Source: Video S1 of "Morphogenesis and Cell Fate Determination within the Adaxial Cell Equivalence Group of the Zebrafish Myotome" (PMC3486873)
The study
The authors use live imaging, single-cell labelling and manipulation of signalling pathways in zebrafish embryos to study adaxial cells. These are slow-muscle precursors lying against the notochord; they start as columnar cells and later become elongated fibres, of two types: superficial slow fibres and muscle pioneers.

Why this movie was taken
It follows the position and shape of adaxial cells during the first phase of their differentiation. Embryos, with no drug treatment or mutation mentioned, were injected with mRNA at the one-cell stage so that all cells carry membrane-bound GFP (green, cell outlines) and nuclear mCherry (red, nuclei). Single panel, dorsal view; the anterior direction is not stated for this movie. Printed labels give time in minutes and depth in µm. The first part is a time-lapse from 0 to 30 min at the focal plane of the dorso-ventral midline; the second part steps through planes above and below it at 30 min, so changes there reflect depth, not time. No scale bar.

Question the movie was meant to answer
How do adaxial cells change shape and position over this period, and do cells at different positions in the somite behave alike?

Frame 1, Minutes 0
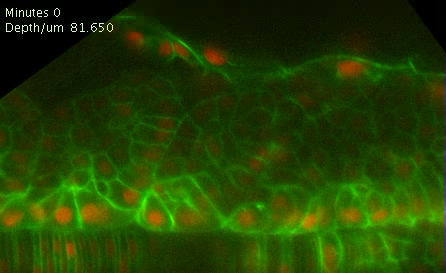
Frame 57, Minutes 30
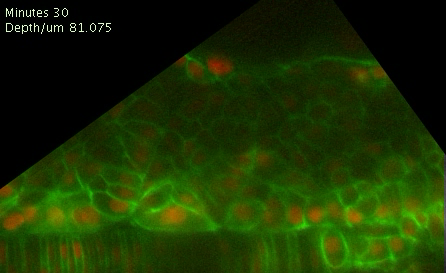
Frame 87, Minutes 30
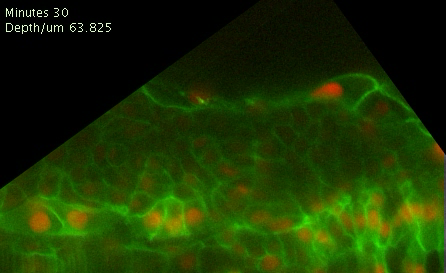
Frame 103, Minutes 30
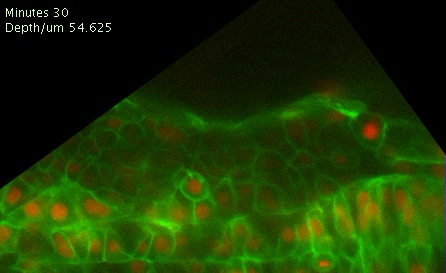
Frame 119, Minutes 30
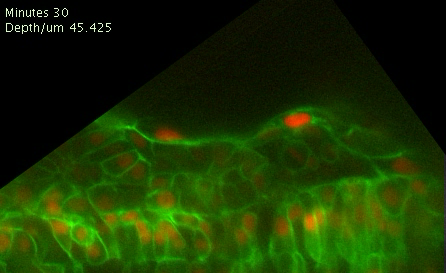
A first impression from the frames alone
One midline cell takes the whole somite length as its neighbour leaves the plane, probably dorsally. Seen: two nuclei stay side by side until about 20 min. The right-hand one dims by 25 min and is gone at 30 min, leaving one lens-shaped cell that tapers to both borders. About 7 µm dorsal, at 74.75 µm, a nucleus lies at nearly the same axial position as the lost one. Inference: the neighbour was pushed or crawled dorsally by several micrometres within about 10 min, so a row is turning into a dorso-ventral stack. This suggests neighbours exchange places around one winner rather than each cell stretching independently. Identity across planes is not traced.

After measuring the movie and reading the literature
A muscle precursor's neighbour leaves the midline plane
In one zebrafish somite, two muscle precursors sitting end to end along the notochord are replaced, in one focal plane and within half an hour, by a single spindle-shaped profile, probably because cells slide over each other in depth, but the movie cannot show where the neighbour went.

The test that would settle this cannot be run: there is a stack only at 30 min, so the neighbour cannot be followed in depth. What follows concerns one pair of cells, in one of three somites in view.

Adaxial cells lie in a row against the notochord, and each becomes a fibre running between somite borders. Cells lying end to end cannot all do so without overlapping. The reported event may be one step of that change.

The observation holds. Two nuclei lie side by side at the midline plane until 25 min, the right one fading by then; at 30 min one remains. There are only seven time points, 5 min apart. The nuclei draw closer, from 33 to 22 pixels, while the membrane between them weakens from the start. That early weakening is not special: an interface in the anterior somite fades similarly, though a posterior one does not. At 30 min the profile tapers to both borders and lacks a clear internal wall over roughly 6-9 µm of depth, although a weak peak persists beside the notochord; walls reappear above and below.

Focus was checked. Some regions suggest the plane climbs 2-3 µm dorsally through the tissue, but many tiles together give no net shift, and those nearest the cell point slightly the other way. Within 3 µm on either side of the plane at 30 min, one main nucleus occupies the place of the pair. Uniform drift alone is therefore unlikely to explain the loss; local tilt remains possible.

Where the neighbour went is unknown. Surrounding nuclei shift four pixels left between 20 and 30 min, predicting it at x=176, and nuclei lie there both about 3.5 µm above and 8 µm below the plane. At the depth cited, 74.75 µm, that place shows one nucleus ending and another beginning; the sharp nucleus lies under the left-hand position. A trio about 7 µm ventral resembles the earlier trio, but such matches proved undiagnostic. "Dorsally", "pushed or crawled" and "one winner" are untested, and the survivor's identity is itself inferred.

The best reading, about 55%, is that the cells overlap in depth as they interleave; dorsal displacement specifically is about 20%. Video S2 cannot test it, and the flanking somites keep several nuclei in the row.

The nearest known work is the source paper. It marks the left cell as first to elongate (Fig. 1D-H) and describes adaxial interleaving in its Introduction. Figures 2, 9 and S3 do not follow the neighbour. Fast-muscle cells intercalate similarly. What is left is one untraced instance of a described process.

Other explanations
1. Focal change or tilted cells with little true exchange, about 25%. For: five chosen region-channel traces (posterior somite and right notochord in both channels; anterior adaxial green) suggest the plane climbs about 2-3 µm dorsally in 30 min; R first brightens, then fades. Against: drift is not uniform. A wider tile test gives medians near zero (0.0 µm at 20 and 25 min; interquartile range -1.3 to 1.7 at 20 min), and tiles nearest the cell give -1.1 µm at 20 min, the opposite sense. No pair within +3 µm at 30 min.
2. The whole trio sank and a different cell fills the plane, about 15%. For: at 88-90 µm (153,218), (176,213), (201,211) match the 20-min trio (157,218), (180,213), (204,209) after the -4 px tissue shift. Against: needs about 7 µm; only 3% of tiles at 20 min shift by 4.5 µm or more; L moved the other way at 25 min; at 20 min patch correlation was similar dorsally (about 0.83 near 73 µm), 0.82 ventrally, and highest in an unrelated plane (0.89 at 59 µm), so the match is not diagnostic.
3. Displacement specifically dorsally with L the winner (first reader): a subset of the best explanation, about 20% overall. Untested; no direct evidence for direction, pushing or crawling. The 25-min patch matches best near 73 µm in red (0.86) but near 83 µm in green (0.69), so the channels disagree.
4. Fusion or death of R, about 5%. Slow fibres stay mononucleate (PMC6632013); no fragments seen at R's place.

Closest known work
Nearest: PMC3486873 (source, opened). Same: this cell, movie and elongation; interleaving into border-to-border cells given as prior knowledge (its ref. 9, not read). Left as new: only that one identifiable neighbour leaves the plane, n=1, untraced.
PMC2543113 (opened, passages): fast-muscle cells elongate by intercalating between neighbours until they reach both borders; differs in cell type and stage.
PMC6632013 (opened, passages): review; muscle pioneers differentiate first in place, slow fibres mononucleate; no neighbour exchange in the passages read.
PMC7197714 and PMC1904199 (opened, passages): adaxial specification and chemokine signalling; nothing on this exchange in the passages read.
PMC6107556 (not opened; search entry only): 4D imaging of chick somite rearrangements.

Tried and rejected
Patch correlation of the pair against all depths at 30 min: rejected as a tracer, because an unrelated plane scored best. Region-based drift estimates: five traces agreed on 2-3 µm of dorsal creep, but left notochord, next somite, lateral tissue and the middle somite's red channel gave near-zero, opposite or erratic values, and tiles gave a median near zero, so uniform creep is rejected as established. Membrane fading as evidence specific to this pair: weakened by the anterior interface. In-plane registration gave near-zero shifts, perhaps biased by fixed background; neighbouring nuclei were used instead. Coarse 3D blob detection missed the 78-µm nucleus; finer found it without a valley. Saturation excluded: red maxima 160-189 of 255. Compression blending lies in the first frames of each block, so last frames were measured.

